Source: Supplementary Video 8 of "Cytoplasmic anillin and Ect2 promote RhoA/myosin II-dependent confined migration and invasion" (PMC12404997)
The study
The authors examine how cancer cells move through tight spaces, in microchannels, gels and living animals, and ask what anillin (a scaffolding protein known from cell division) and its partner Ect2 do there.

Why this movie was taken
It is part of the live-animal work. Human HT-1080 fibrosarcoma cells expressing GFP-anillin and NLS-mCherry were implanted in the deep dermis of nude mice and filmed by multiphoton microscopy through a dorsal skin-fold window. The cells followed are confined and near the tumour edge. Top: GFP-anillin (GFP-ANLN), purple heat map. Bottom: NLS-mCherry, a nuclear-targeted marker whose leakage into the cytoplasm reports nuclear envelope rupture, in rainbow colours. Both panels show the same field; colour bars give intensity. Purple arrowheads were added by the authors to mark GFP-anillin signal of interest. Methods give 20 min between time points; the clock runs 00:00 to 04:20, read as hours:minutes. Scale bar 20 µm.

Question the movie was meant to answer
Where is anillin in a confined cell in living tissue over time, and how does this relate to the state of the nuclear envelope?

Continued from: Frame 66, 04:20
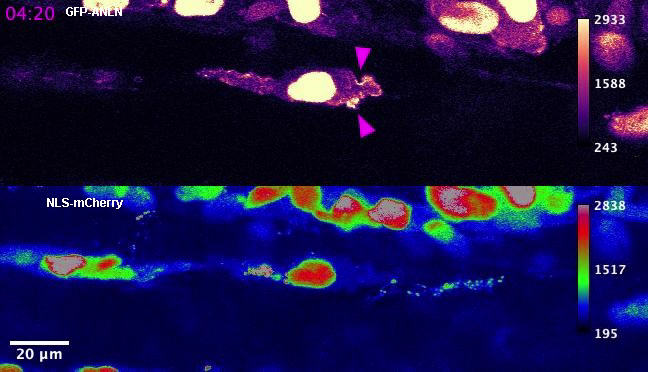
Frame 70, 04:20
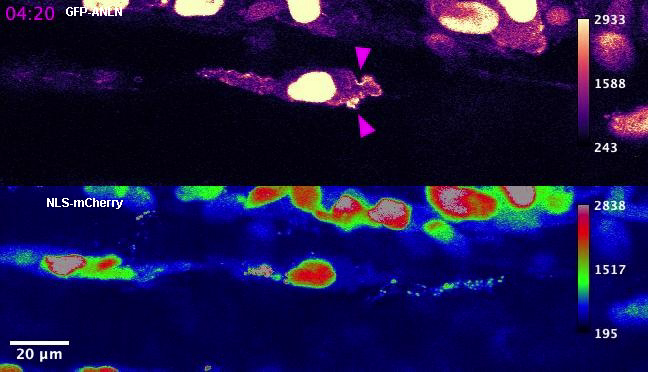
The cells show no new step: the clock still reads 04:20 and this is the same time point held on screen. The end cell's rimmed terminal bulge and rounded nucleus remain one observation, so the movie ends without showing whether the bulge retracts or leads to an advance.

The still does show that the end cell's cortical anillin is not confined to its tip. A beaded anillin line also follows the edge of the tail, while the strongest extranuclear signal sits at the bulge's neck and the lower-edge mass. That suggests actomyosin is organised at both poles but probably contracts most around the tip, although neither myosin nor RhoA is shown. A saturated nuclear pool coexists with this cortex, and NLS-mCherry remains bounded by the nucleus. Cortical anillin therefore need not mean an open envelope at that moment. How it got there, by an earlier repaired rupture, export or new synthesis, cannot be decided from 20-minute samples.

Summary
Anillin links RhoA, actin and myosin. In most interphase cells it is held largely in the nucleus, but the end cell of this file kept a second pool at its cortex for 4 h 20 min without dividing. That pool was rebuilt repeatedly: a rim beyond the nucleus (00:00), patches at both ends (01:40), compact foci (02:40), a brighter beaded rim (03:20), two tip masses as the tip withdrew slightly (03:40), and a line around the neck and lobe of a bulge (04:20). From 03:20, extranuclear anillin at the front averaged about half more than before 02:40. This fits local actomyosin contraction around small bleb-like protrusions, though myosin and RhoA are not shown. The tip made no net advance, but the thin tail shortened by about 11 µm between 02:20 and 03:20, so the rear retracted and the cell became shorter.

Its nucleus went from teardrop to rod, became stepped, folded (03:20–03:40) and rounded up by 04:20, keeping NLS-mCherry inside. A cell in the track above gave a contrast: both markers were diffuse during probable mitosis (01:20–02:00), with anillin lining the cleft at 02:00, then concentrated in two daughter nuclei by 02:20.

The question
The movie answers this partly. It clearly shows where anillin is: in the nucleus, more weakly in the cytoplasm, and at the cortex, strongest around the tip with further signal along the tail. After 00:00, NLS-mCherry just in front of the nucleus stays at about 10–15% of nuclear level, even when the nucleus is folded and tip anillin is highest. In the study's own leaking cell (Supplementary Video 7) the same ratio rises from about 0.3 to 0.65. Cortical anillin, and its later enrichment, therefore coexist with an envelope showing no detectable ongoing rupture. The movie does not show how anillin got there. It was already cortical at 00:00, when a haze at a quarter of nuclear level lay beyond the nucleus and then faded, so an earlier, repaired rupture is possible; 20-minute sampling could miss brief or small leaks. Two neighbours are less clear: a protruding cell carries NLS-mCherry haze through its anillin-filled cytoplasm at up to about 30% of nuclear level, and a broad NLS-mCherry body surrounds a nucleus farther back in the file. Leakage, incomplete import and overlapping nuclei cannot be separated there.

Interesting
1. The nucleus shortened from roughly 22 to 16 µm, mostly from behind and mainly after 02:40, alongside tail retraction, and its fold reversed. The contracting rear may have pushed the nucleus, or squeezing may have eased. Shortening is fairly certain, its cause is not, and rotation could contribute. Faster three-dimensional imaging with a lamin marker and myosin inhibition would test it.

2. The end cell retracted its rear without its tip advancing, while a neighbour extended and withdrew an anillin-lined corner. Cortical contraction may need a deformable path or adhesion to yield movement. Confidence is moderate for the pattern and low for the cause. Imaging collagen, myosin and RhoA activity, or opening a path by laser ablation, would help.

3. One bright granule in the NLS-mCherry channel marked the nuclear rear throughout, and a larger cluster joined it at 04:00 and reached about 7 µm farther along the tail by 04:20. Similar granules lie in the tissue, so these are probably autofluorescent, perhaps lysosomes, but nuclear fragments are possible; confidence is low. Spectral imaging, LysoTracker and DNA or lamin labels would separate these.

